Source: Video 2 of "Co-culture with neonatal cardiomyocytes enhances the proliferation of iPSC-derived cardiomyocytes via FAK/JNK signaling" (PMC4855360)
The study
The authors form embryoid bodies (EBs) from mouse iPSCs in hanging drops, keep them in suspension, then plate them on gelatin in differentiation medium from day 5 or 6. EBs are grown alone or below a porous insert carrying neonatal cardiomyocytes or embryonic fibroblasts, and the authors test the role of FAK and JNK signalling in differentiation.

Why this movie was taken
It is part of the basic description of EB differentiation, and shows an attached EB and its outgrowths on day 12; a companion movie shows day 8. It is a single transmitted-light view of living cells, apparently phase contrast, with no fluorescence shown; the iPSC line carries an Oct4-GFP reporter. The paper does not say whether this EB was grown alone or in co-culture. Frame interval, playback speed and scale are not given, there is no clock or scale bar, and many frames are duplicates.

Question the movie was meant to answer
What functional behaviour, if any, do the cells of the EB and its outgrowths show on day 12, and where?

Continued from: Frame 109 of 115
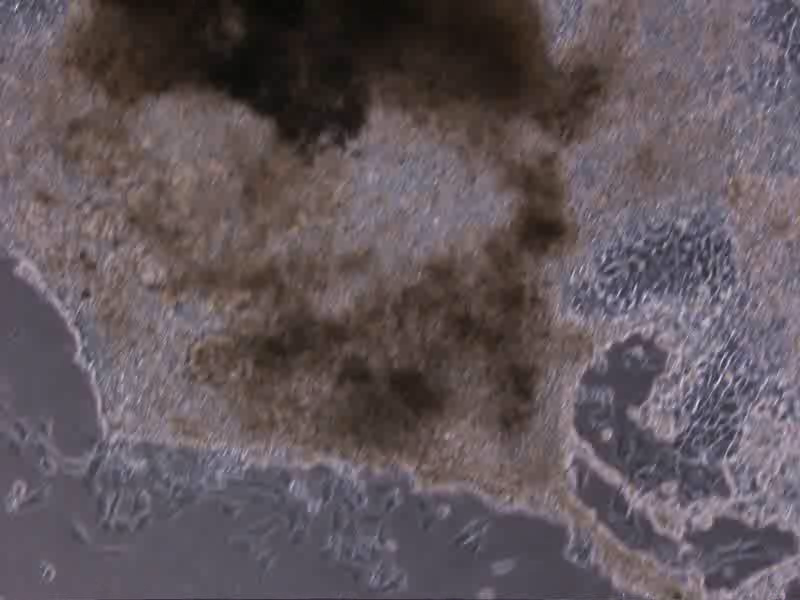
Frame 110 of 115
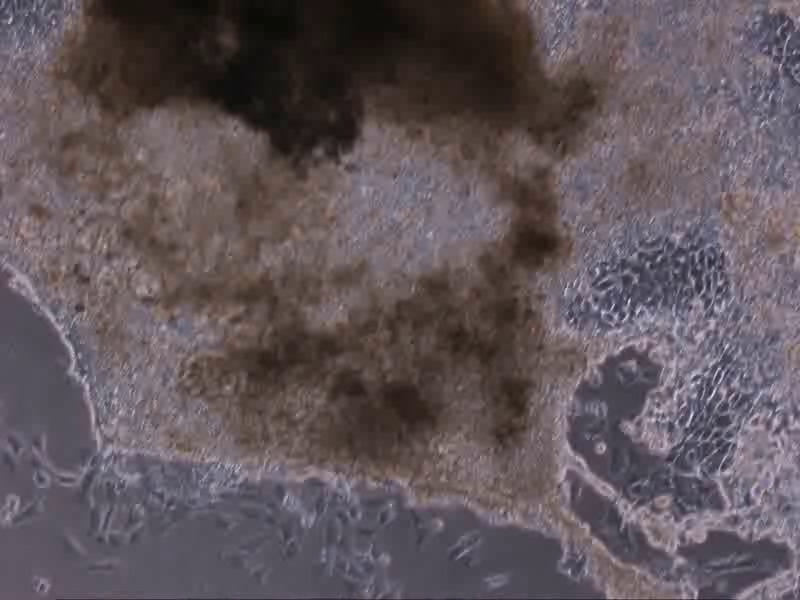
The contractile tissue is still shortened at close to its full extent, while the dish or stage carries the entire view further. The core, the free margin, the epithelium-like patch and the isolated cells on bare gelatin move on by about the same amount in the same direction, so that shift is not contraction. Compared with those cells, the ridge and the smooth margin beside it remain drawn together, as at the peak of earlier beats.

A peak held for about two frames also occurred in the previous twitches, so this beat has a normal time course despite the disturbance. Because the whole-field shift keeps growing while the local shortening has levelled off, the two movements are separable and have different causes. The gap keeps its outline and the rounded cell inside it stays close to the wall, so it is probably attached. Relaxation should follow if this is a complete twitch.

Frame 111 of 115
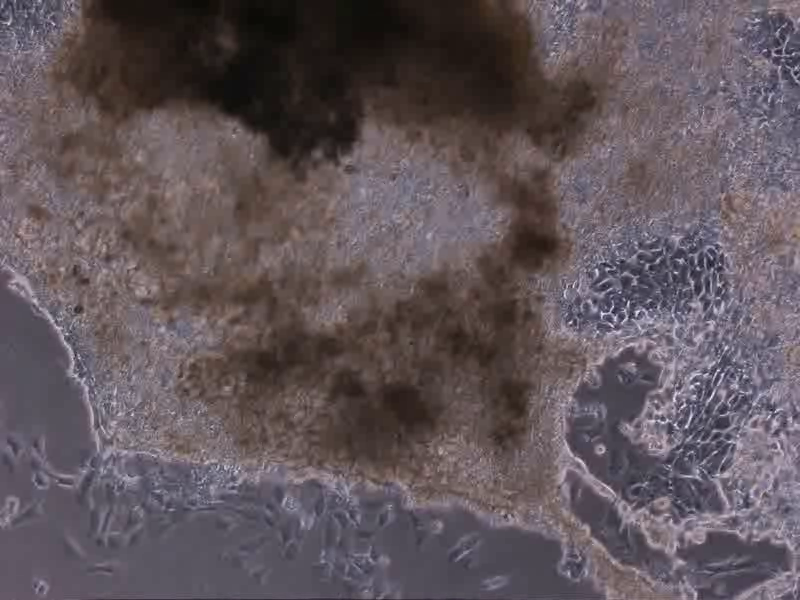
The contractile tissue relaxes from its fifth beat as the shift of the dish or stage comes almost to an end. Relative to the isolated cells on gelatin, the ridge and free margin have lost more than half of their inward displacement in this step, much as they did at the same point of earlier beats. The small remaining movement shared by the whole view is not biological, and it does not recoil, unlike the local twitch.

With much of the smear gone, the epithelium-like patch shows closely apposed polygonal cells, while cells beside the gap are elongated and roughly aligned. They may be stretched by steady tension along the gap, or simply be another cell type; this sharper detail is recovered image quality, not a change of shape. The rhythmic pull of the beating sheet reaches only the near end of the strand across the gap, so it is probably not what aligns the cells on the far side.

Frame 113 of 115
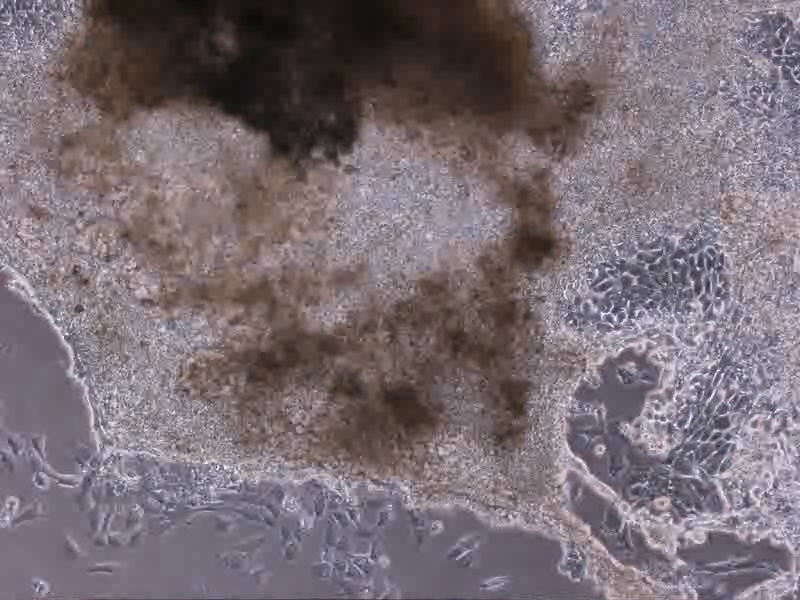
The contractile tissue completes its fifth relaxation and returns to rest. About a fifth of the displacement remains one frame after the last view, and none is left by the end. In that final step everything, including the isolated cells on bare gelatin, brightens together by about a quarter, so a change in exposure or illumination explains it and not thinning of the relaxing tissue.

The ridge, the free margin and the strands across the gap now keep the same arrangement relative to the core and the outer cells as before the beat, so the twitch left no lasting strain, and the dish's shift did not tear or fold the sheet. Just beyond the margin, many spindle-shaped cells lie roughly along it among a few bright, rounded ones. The rounded cells could be dividing, dying or loosely attached; none changes enough to tell. These outer cells have taken no part in any beat.

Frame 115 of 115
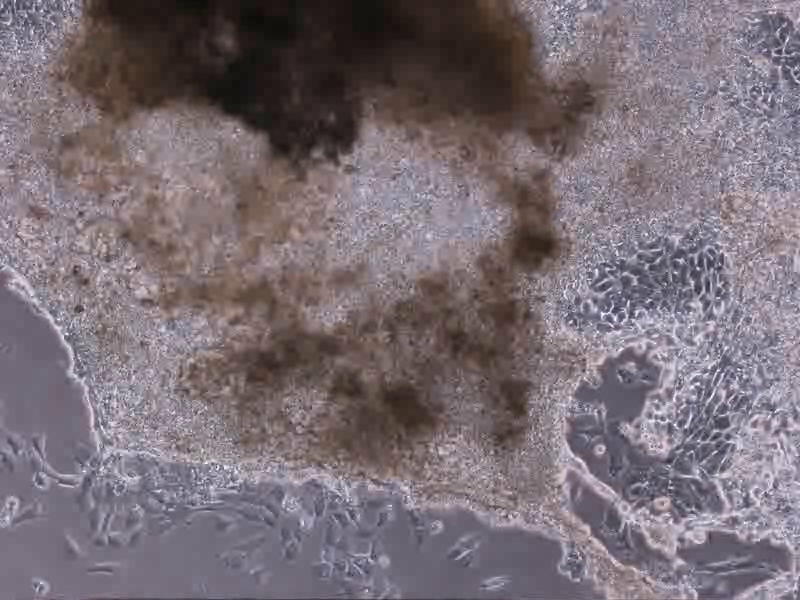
The embryoid body ends the movie at rest between beats. In these last frames the ridge, the free margin, the strands across the gap, the epithelium-like patch and the spindle-shaped cells on gelatin all hold their positions, and the tissue stays where the shift of the dish or stage left it.

Across the movie, the ridge and the adjoining smooth margin have contracted and relaxed five times: four beats 17 to 18 frames apart, then one after a pause of just over 30 frames. Each began in the ridge, drew surrounding tissue toward it by about 2%, and reversed. This local, repeated and reversible shortening is strong evidence for functional cardiomyocytes, although no sarcomere or calcium marker is shown here. The core, the epithelium-like patch and the single outer cells did not beat, so the function is confined to one part of a mixed outgrowth. Calcium imaging and troponin staining of the same site would show which of the moving cells contract and which are carried along.

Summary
By day 12 the embryoid body has attached and spread into several tissues: a deep core, a multilayered sheet with thick ridges, spindle-shaped cells beyond its margin, and an epithelium-like patch beside a sparsely occupied gap crossed by strands. One part of this outgrowth beats. After rest through frame 21, the thick ridge near the free margin and the tissue around it contract and relax with peaks near frames 24, 41, 59 and 77, then again at frames 109 to 110 after a pause. Shortening takes one to two frames and relaxation is slower. Tissue across the ridge draws together by about 2%, and the largest displacement is a fraction of a cell's width. From frame 108 to 111 the dish or stage also shifted everything, including unconnected cells, but the fifth beat stands out against those cells. At frame 113 the whole view brightened. No migration or division was seen, so little real time probably passed.

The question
The movie answers it: part of the outgrowth beats spontaneously on day 12. The beating domain covers the ridge, the adjoining sheet and the smooth free margin toward the gap. It tugs the root of the gap strand, whose far end stays fixed, and the near part of the thick cord continuing from the margin. The core's visible edge, the epithelium-like patch and the isolated cells on gelatin do not move with it. Local, repeated, reversing shortening points strongly to cardiomyocytes. In other work, mouse iPSC-derived cardiomyocytes from embryoid bodies beat spontaneously, carry troponin I and connexin 43, and stop when L-type calcium channels are blocked (PMC7169008). Here identity, calcium and coupling are inferred from movement alone. A beat rate per minute cannot be given, because the frame interval is unknown. The companion day-8 movie also shows a local beating region, moving every 13 to 14 frames, but the two rates cannot be compared without frame timing.

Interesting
In each of the first four beats the ridge moves before the far margin and strand, by less than one frame. This could mark a pacemaking site whose excitation spreads, or only the mechanical pull of a contracting focus on passive tissue. Confidence in the order is moderate to high, in its cause low. High-speed calcium or voltage imaging, with gap junctions blocked, would separate these.

The rhythm is regular for four beats, then a peak is delayed to about 33 frames, a little less than two usual intervals, and the rest before the first beat is also long. Slow pacemaking or failed spread from the pacemaker could cause this, but repeated or lost frames could mimic it. Confidence that the tissue itself paused is low to moderate. A timed recording of many beats, with calcium imaging to see whether the pacemaker fires during pauses, would test it.

Along the lower free margin, the stretch crowded with spindle-shaped cells moves little, while the smoother stretch with few cells is the one pulled hardest. Beating might discourage cells from leaving, crowded cells might anchor the edge, or the two stretches may simply differ in lineage. Confidence in the difference is moderate to high, in any link low. Stopping the beat with a calcium-channel blocker or a myosin inhibitor and following outgrowth, together with troponin T and vimentin staining, would help.

